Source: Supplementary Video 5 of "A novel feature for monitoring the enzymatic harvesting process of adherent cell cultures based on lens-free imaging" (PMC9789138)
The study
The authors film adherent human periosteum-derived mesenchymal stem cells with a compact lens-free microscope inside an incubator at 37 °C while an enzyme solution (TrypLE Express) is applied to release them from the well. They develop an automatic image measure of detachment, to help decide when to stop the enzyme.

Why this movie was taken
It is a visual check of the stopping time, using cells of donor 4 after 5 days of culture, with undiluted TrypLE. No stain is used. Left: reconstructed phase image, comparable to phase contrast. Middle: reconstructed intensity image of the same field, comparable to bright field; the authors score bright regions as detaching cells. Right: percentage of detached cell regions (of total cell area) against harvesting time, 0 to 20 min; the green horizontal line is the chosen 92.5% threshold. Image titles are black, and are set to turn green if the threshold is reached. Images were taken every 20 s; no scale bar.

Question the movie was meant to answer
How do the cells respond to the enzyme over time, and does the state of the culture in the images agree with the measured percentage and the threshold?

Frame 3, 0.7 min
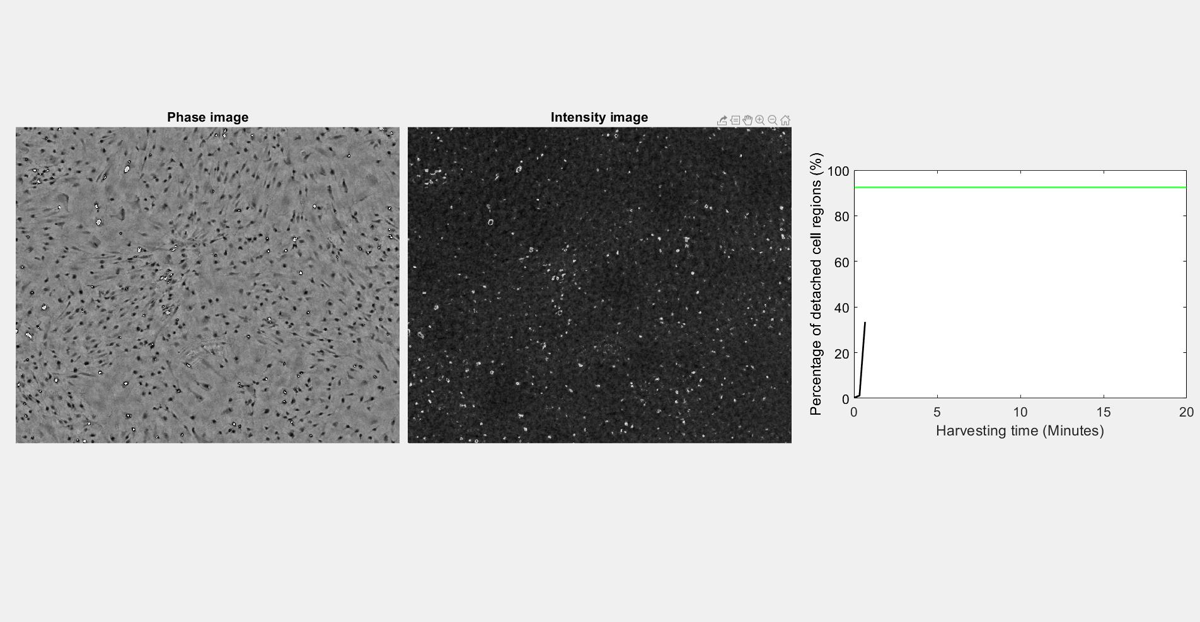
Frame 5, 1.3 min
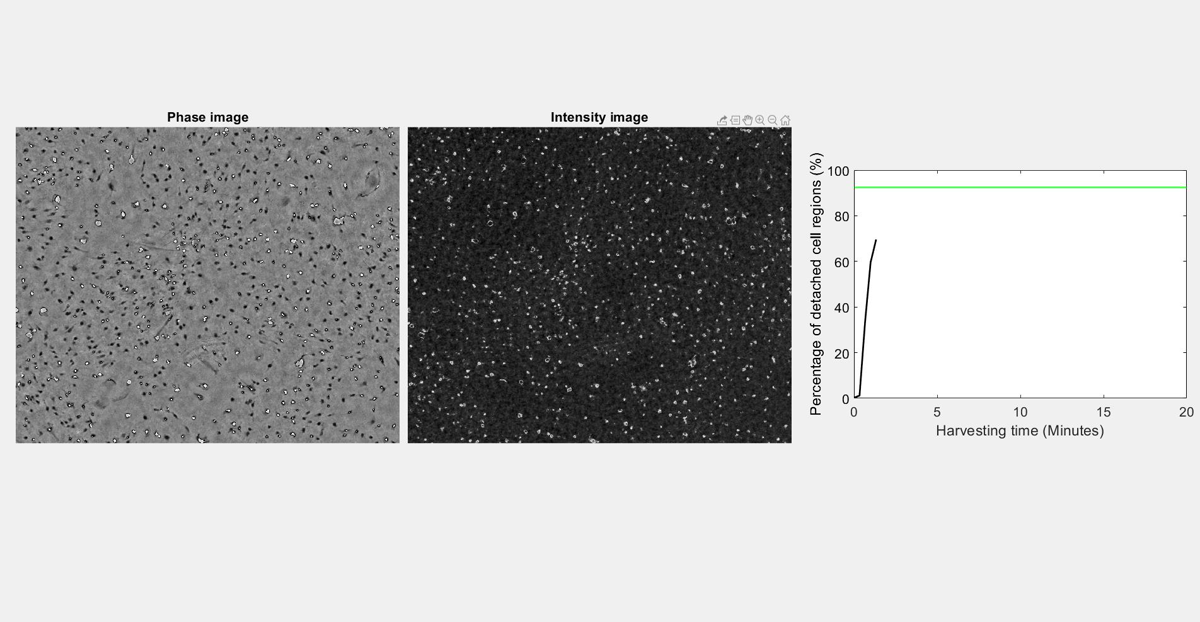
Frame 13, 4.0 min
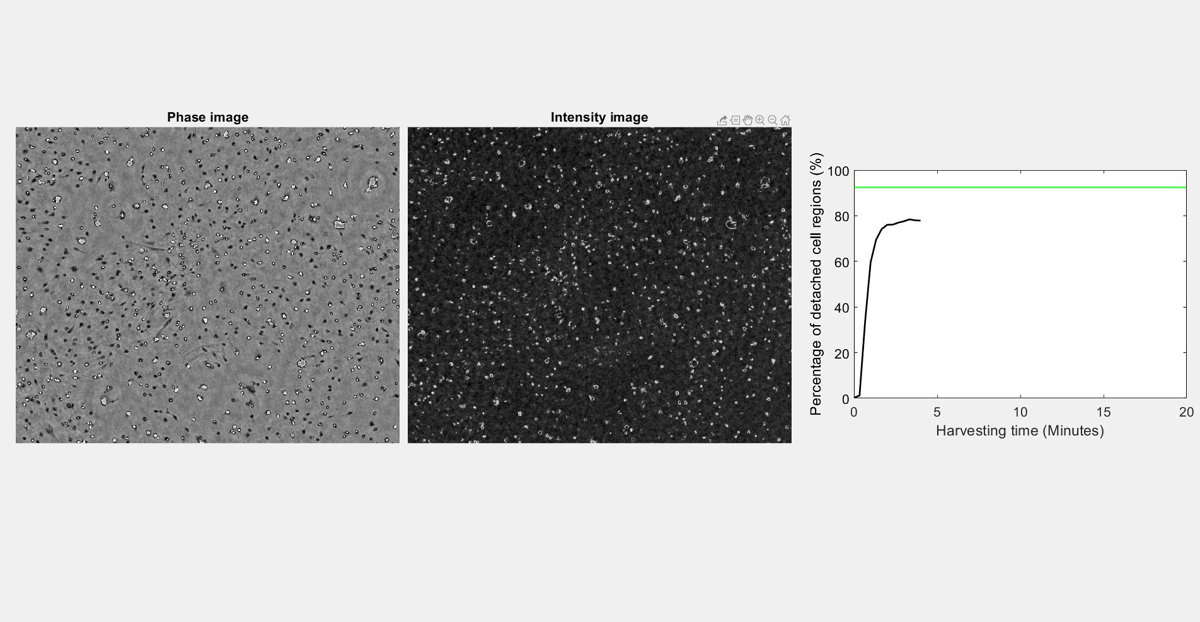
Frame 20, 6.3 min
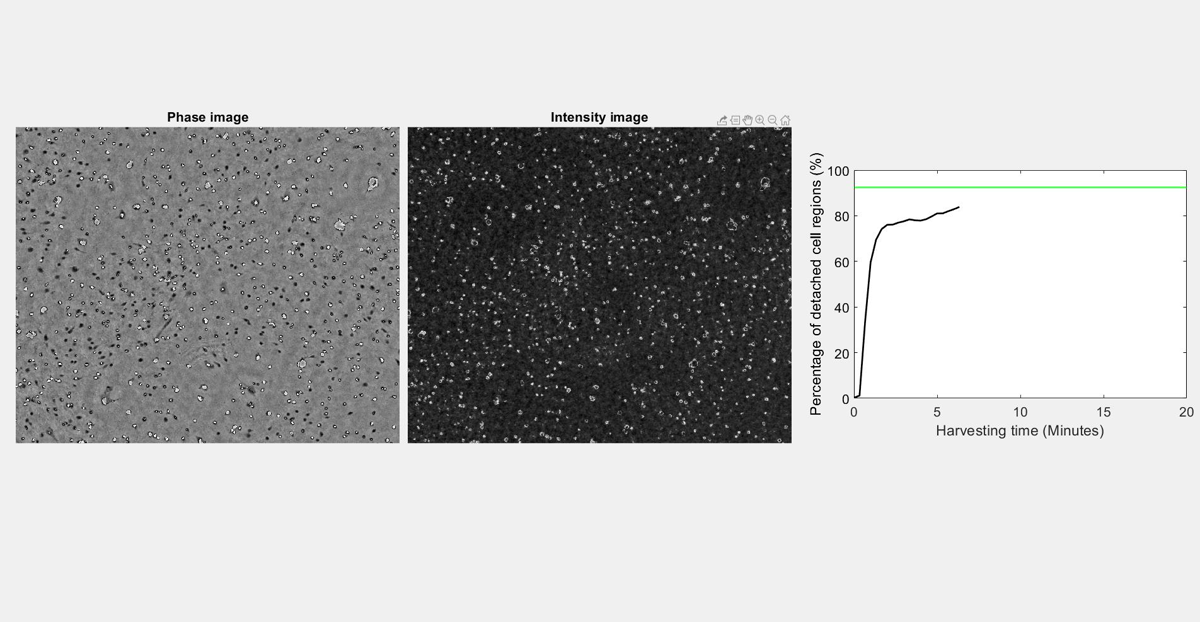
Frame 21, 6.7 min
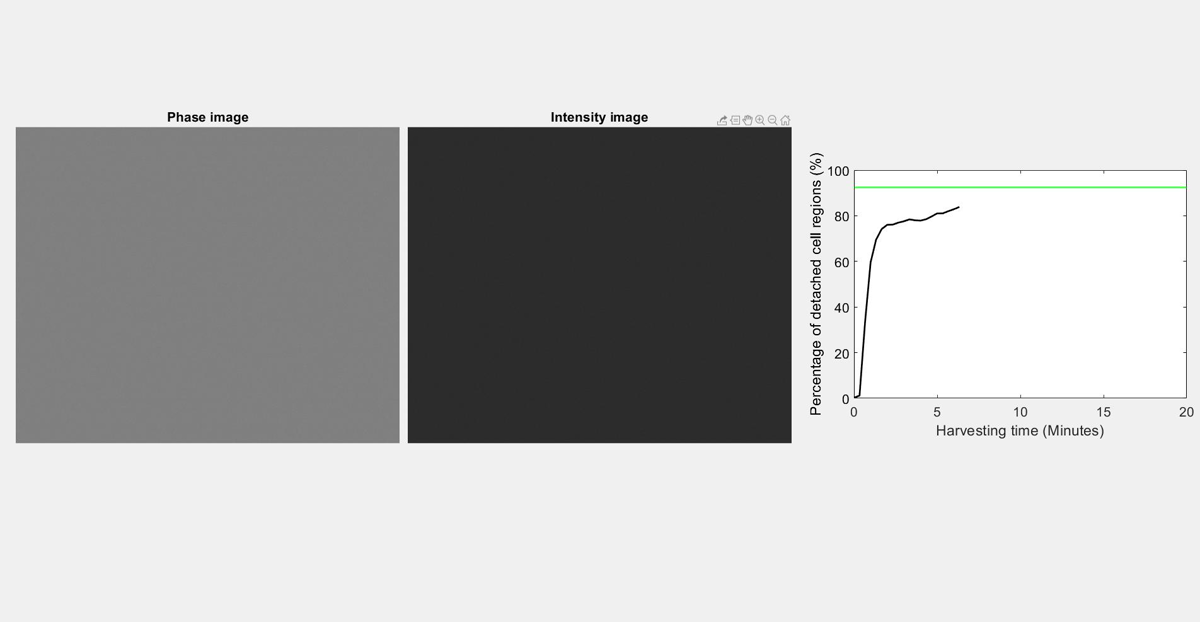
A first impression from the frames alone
Detachment has two stages: a fast collapse, a real pause near 76-78%, then a second slow rise. Seen: the score rises from about 1% at 0.3 min to 69% at 1.3 min and about 76% at 2 min. It stays at 76-78% until just past 4 min, then climbs at 2-3 points per minute. The cells pause too: the share with a bright phase centre, as counted in the notes, stays near 37-40%. Most unscored bodies are already compact, so the pause is not a pool of still-spread cells. Known: fast trypsin-induced retraction is driven by actomyosin tension, usually followed by slower loss of attachment. Inference: tension-driven recoil runs out, then digestion of basal or shielded anchors sets the rate. The pause looks like a lag before the second process, which a simple mixture of fast and slow exponentials would not give. Alternatives are a delay in enzyme penetration, a cortical recovery step after recoil, or a threshold effect in the score.

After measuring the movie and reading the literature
Cell detachment pauses before a slower second stage
When enzyme is added to release stem cells from a dish, most contract within about a minute and a half, then the overall signs of release stall for about two minutes before slowly rising again, a pause the authors themselves plotted and described.

What is untested comes first: no movie here measures tension or adhesion, there are no inhibitor wells, and the paper states that it has no replicates. The two-step mechanism is therefore a hypothesis.

What is seen is a population stall. Spread cells become compact within about 1.3 min and the score reaches 76% at 2 min. It gains about 1 point per minute until 4 min, with a flat stretch at 3.3-4.0 min, then climbs at 2.5-2.75 points per minute. Fast and slow groups released together can only give a decelerating curve, and that model fits worse than one with a lag in both curves tested. A slow group with its own delay would still fit.

The stall is in the images as well as the score. The share of bright bodies is flat from frame 7 to 13 at five cut-offs. Among 533 of 816 bodies followed, mean peak brightness changes by +0.14 (CI -3.1 to 3.3), then rises by 5.4. However, this is an average: 179 bodies rose and 165 fell by more than 15 levels, and one-frame jitter is of that size in 39% of comparisons. I cannot say that each cell pauses.

A pause or dip occurs in four of five other movies. Followed bodies dim clearly in Video 2 (n=758) and Video 7 (n=751), and borderline in Video 1 (n=637); Video 4 is flat (n=351). It is absent in donor 6, which is near its ceiling by 1.3 min.

A reasonable account is retraction into compact, still-anchored bodies, followed by a lagged loss of anchors. Earlier work supports myosin-dependent retraction under trypsin and feedback between contraction and adhesion loss. Evidence against a true arrest is that circularity in donor 2 rises through the pause, as does the roundness of its followed bodies, although elongation is flat in donor 4. An optical cause, with brightness depending on height at a manually fixed focus, and brief re-attachment both remain open.

The observation is not new. The paper describes a 'short stationary or re-attachment phase', calls it unexpected and reported for the first time, and plots it in Figs 6, 7 and S2. My additions are the tracked-body averages, the cut-off check and the lagged fit. Myosin inhibition and imaging of basal contacts from 2 to 5 min would decide the cause.

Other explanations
1. Brief re-attachment or relaxation (authors' term; about 25%). For: tracked dimming in Videos 2 and 7. Against: no visible respreading; 9x9-window area steady at 15.6-16.4 px in donor 4. It overlaps with the best explanation.
2. Optical non-monotonicity (about 20%): brightness depends on height, index and a hand-set focus depth. For: shape continues to change in donor 2. Against: stall at five cut-offs; elongation flat at 1.45-1.48 in donor 4. Not excluded; all my readouts are optical.
3. Fast and slow cells releasing independently (authors' reason for two rates; about 10%). Against: simultaneous-start model fits worse in 2 of 2 curves and cannot give a dip. A delayed slow subgroup is not excluded.
4. Delayed enzyme access or temperature (about 5%). For: similar timing across wells. Against: a stall after a fast start is not expected; pause persists with 5x dilution.
5. Threshold or denominator effect alone: largely excluded.

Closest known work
PMC9789138 (source; opened): same observation, plotted and claimed as first report; no cytoskeletal test. Nearest other paper: PMC3517853 (opened at search terms): trypsin de-adhesion of MDA-MB-231 cells, a sigmoidal area curve with two time constants in tens of seconds, delayed by blebbistatin; it stops when cells are round but attached, so covers only the first stage. PMC10165398 (opened at search terms): Accutase at 22 C, HeLa; adhesion loss triggers contractility that speeds adhesion loss; no pause in the passages read. PMC11365101 (opened at search terms): trypsin on MDCK; exponential height rise to plateau, no pause in the passages read. Ten searches in all (35-37 were eight of them) returned no second report. Left as new: only the tracked-body averages, cut-off check and lagged fit.

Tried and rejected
Rejected: my earlier wording that the pause belongs to individual cells. Cut-off effect. Frame drift. Blank frame 21. Simultaneous biexponential. Denominator change alone. Failed measures: a check returned nothing; a check tracking in Videos 1 and 2 used a wrong crop and is discarded, replaced by; the mask share in a check missed the top of the panel and is replaced by a check. Limits: tracking keeps 533 of 816 to 351 of 412 bodies and favours those that stay put; bodies are about 10 px in area; Video 6 tracks only 225 of 562 to frame 20. Video 3 was not opened.

